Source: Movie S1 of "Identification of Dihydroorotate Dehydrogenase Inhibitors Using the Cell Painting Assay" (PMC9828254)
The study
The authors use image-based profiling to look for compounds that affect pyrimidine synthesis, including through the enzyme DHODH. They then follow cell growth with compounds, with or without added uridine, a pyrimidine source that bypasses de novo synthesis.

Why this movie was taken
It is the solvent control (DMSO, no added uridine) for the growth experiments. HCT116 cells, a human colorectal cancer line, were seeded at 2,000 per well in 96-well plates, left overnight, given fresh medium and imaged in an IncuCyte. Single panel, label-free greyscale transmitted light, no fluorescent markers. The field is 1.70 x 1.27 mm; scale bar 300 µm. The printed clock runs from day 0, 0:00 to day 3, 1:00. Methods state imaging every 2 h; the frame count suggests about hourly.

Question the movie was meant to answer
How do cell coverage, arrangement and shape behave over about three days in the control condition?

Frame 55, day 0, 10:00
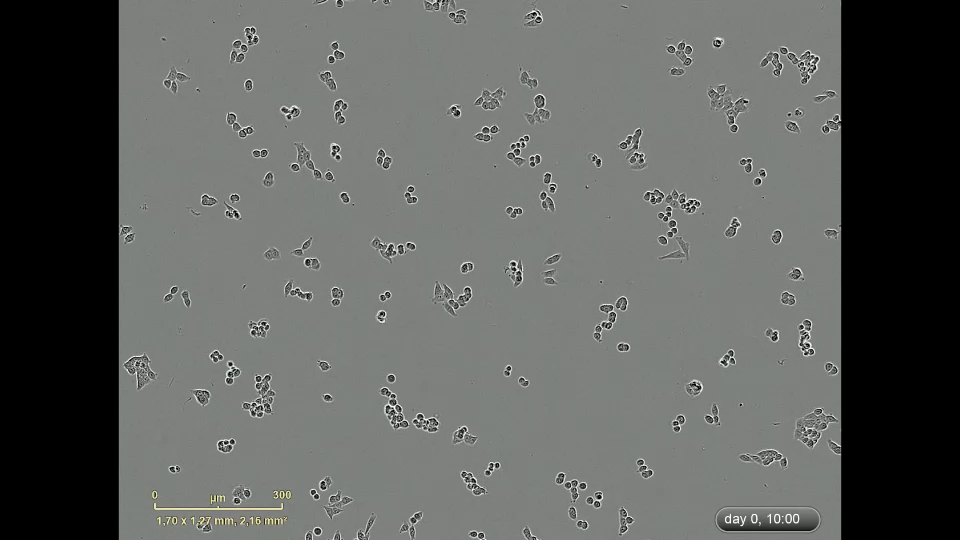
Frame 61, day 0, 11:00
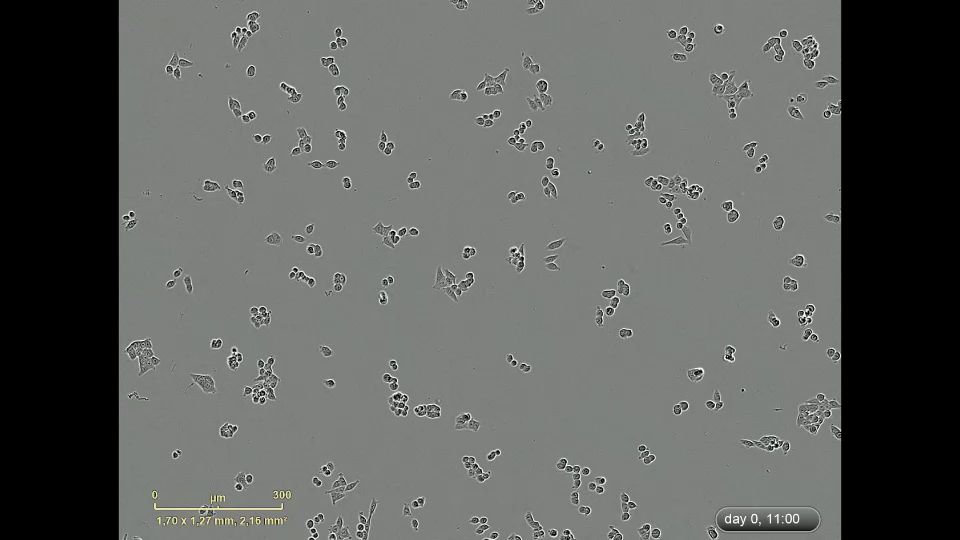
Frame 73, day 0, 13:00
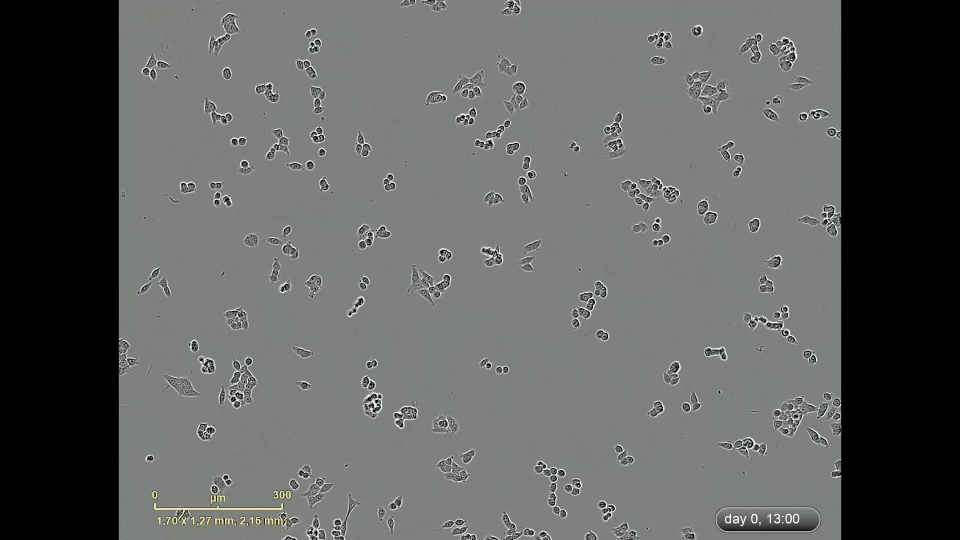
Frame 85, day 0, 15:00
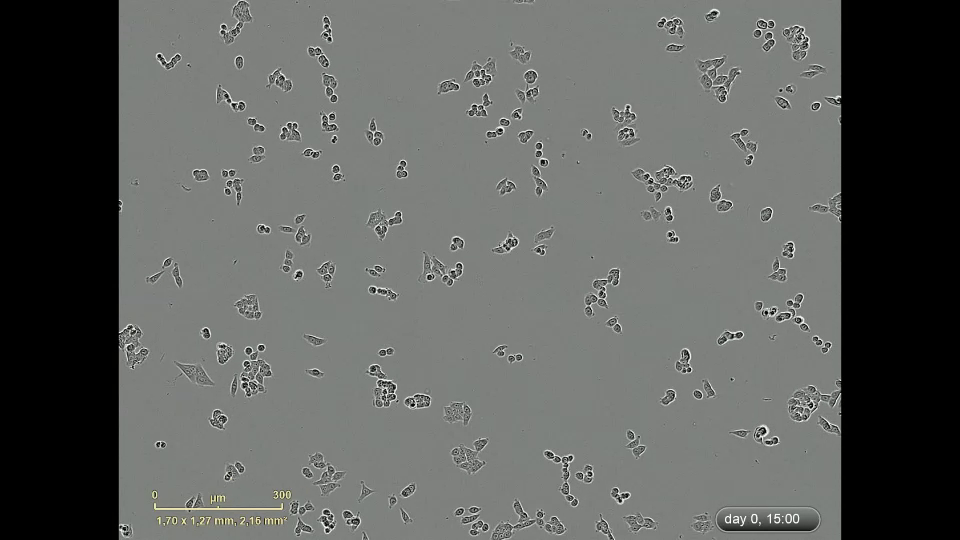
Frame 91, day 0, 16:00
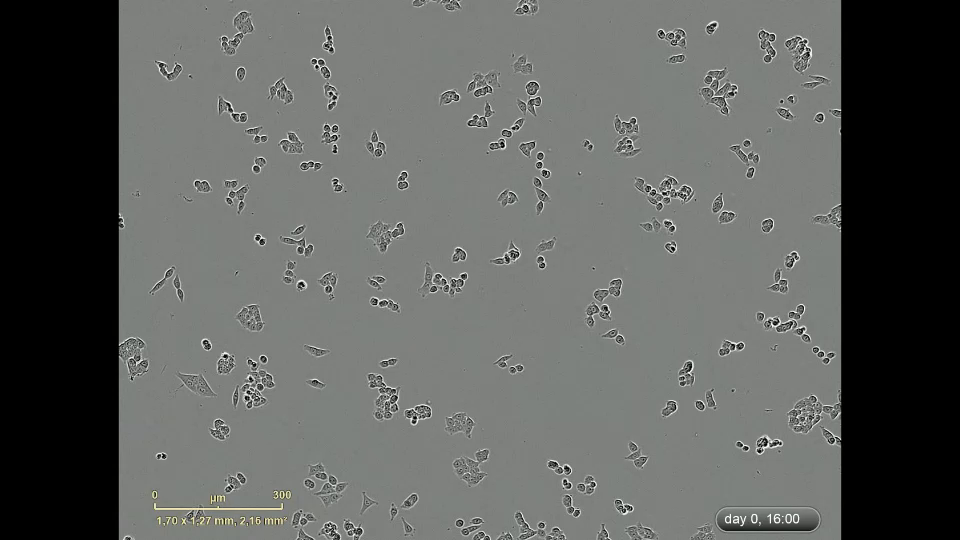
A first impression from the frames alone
An isolated family divides early, then barely grows for about two days with free space all round it. Seen: a stretched spindle pair rounds and divides at about day 0, 7:00-9:00. Two spindles at this site then divide at about day 0, 22:00-23:00 and day 1, 1:00-2:00. From about day 1, 9:00 to the end the group stays a small star of a few cells, while sheets elsewhere enlarge and fuse. It appears to touch no neighbour, so crowding, fusion and recruitment do not confuse the reading. Known: blocked de novo pyrimidine synthesis can let cells finish a cycle or two on stored nucleotides before stalling. Inference: this is lineage-level evidence that division itself stops, which coverage cannot show. It may be a built-in clone assay for how many rounds the stored pools support. The fit across the field shift and the exact cell counts are uncertain at this resolution.

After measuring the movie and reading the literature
A small cell family stops dividing, keeps spreading
In a film that proves to be a drug-treated well and not the untreated control, one isolated pair of colon cancer cells divides twice to make eight cells by about 35 hours, then makes no more for 38 hours while the group goes on spreading over free space.

One small family of colon cancer cells divides twice and then stops, with open space all round it. What is missing should come first: the same division counts were not made for many families with and without uridine, so the cause in this one family is inferred from the behaviour of the field.

The film is not the untreated control. The supplement's Fig. S7 shows the same field at 4 of 4 times, labelled compound 2 without uridine (compared by eye with 2 and 31). Coverage agrees: it levels off near 0.6, while s002 and s008 reach 0.96-0.99. File order therefore does not follow the movie list. By eye, s006 is brequinar, s003 compound 7, and s009 compound 2 with uridine from 24 h on, which fills the field.

After registration the family is easy to follow. Two spindles divide at 8:01-9:00. The four cells divide at day 1, 5:00-6:00, 7:00 and 11:00. The first reader put this second round several hours too early. Cycles took 20-26 hours, so a third round was due at 50-60 hours. None of the 8 cells made it in the remaining 38 hours; one looks unhealthy at the end. Crowding cannot explain this.

'Barely grows' is half right. Cell number is fixed, but the footprint rises from about 5,700 to 10,500 µm². Spreading is seen; gain in mass is untested.

Is it the drug? One family cannot tell: two slow families also turned up in films that grow to confluence. The field can. Rounded cells, a rough proxy for division, fall from 214 at 12 hours to 37, with space still free, while s002 has 350 at 45 hours. Against a neat story, s006 keeps about 90-118 rounded bodies late and creeps up to 0.73 coverage, and the same proxy also falls at confluence in s002 and s008.

All 3 families examined in the main film go quiet, at 35, about 38-41 and about 42-48 hours, after roughly two to three rounds. That does not support counting rounds as a measure of stored nucleotides, but three families from one well cannot settle it.

The main result is known. The source paper reports growth loss after 36 hours, reversed by uridine, and pictures this field. Others report S-phase arrest and enlarged cells under pyrimidine block. What is left is one family history and a correction of the film's identity. The decisive test is tracking many families with a nuclear marker and EdU, with and without uridine.

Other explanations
1. Naturally slow clone, unrelated to drug (about 10% as sole cause for this one family). For: 2 slow small families turned up among the few followed in growing films: one near-isolated cell at (235,454) in rescued s009, still a few cells after about 24 h, and a pair at (106,660) in s008. Against: the target had 20-26 h cycles and then all 8 cells stopped, with the whole field slowing.
2. Contact inhibition or fusion: excluded for this group; free space on all sides to the end.
3. Divisions balanced by deaths or departures: not seen in hourly crops. A missed division is unlikely because daughters stay rounded for hours (inference).
4. A DMSO well that ran out of medium: about 2%, given the Fig. S7 match.
5. Stored pools permit a fixed number of divisions (the first reader's clone assay): not supported. 3 families in one field stopped after about two to three rounds; too few to exclude it or to prove a common clock.
6. Complex III or another off-target effect: full uridine rescue argues against it, per the paper.

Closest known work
Nearest: PMC9828254, the source (opened): same cells, treatment and, in Fig. S7, the same field; reports growth suppression after 36 h and uridine rescue by confluence. Left as new: the division-by-division history of one family and its area per cell.
PMC9359916 (passages opened): brequinar 1 µM blocks A549 proliferation; nucleotide imbalance gives growth without division, and pyrimidine synthesis inhibition is named as an exception among perturbations that do not enlarge cells. Same: bigger non-dividing cells. Differs: volume in bulk, other lines, no families.
PMC7707548 (passages opened): brequinar and ML390 arrest glioblastoma cells in S phase at 24 h, rescued by uridine, without measurable cytotoxicity. Differs: flow cytometry, no lineage timing.
Searches showed no family-level division count after DHODH inhibition; only titles and openings were seen, so this negative is weak.

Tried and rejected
A first registration failed on an unsupported option and was replaced by cross-correlation of a texture image, checked by following the target; jumps at t46, t52 and t56 shift some crops, and the left group is out of view at t56. An automatic search for isolated groups returned mostly debris, so candidates were kept by eye, which is a selected and not a random sample. Whole-field nuclear counting was not attempted at this resolution. The coverage threshold inflates thin early cells, so only the contrast between films is used. The first reader's second-round division times were rejected, as was 'barely grows'. s005 and s007 were not opened (limit of five). s002 and s008 could not be assigned a condition with certainty.

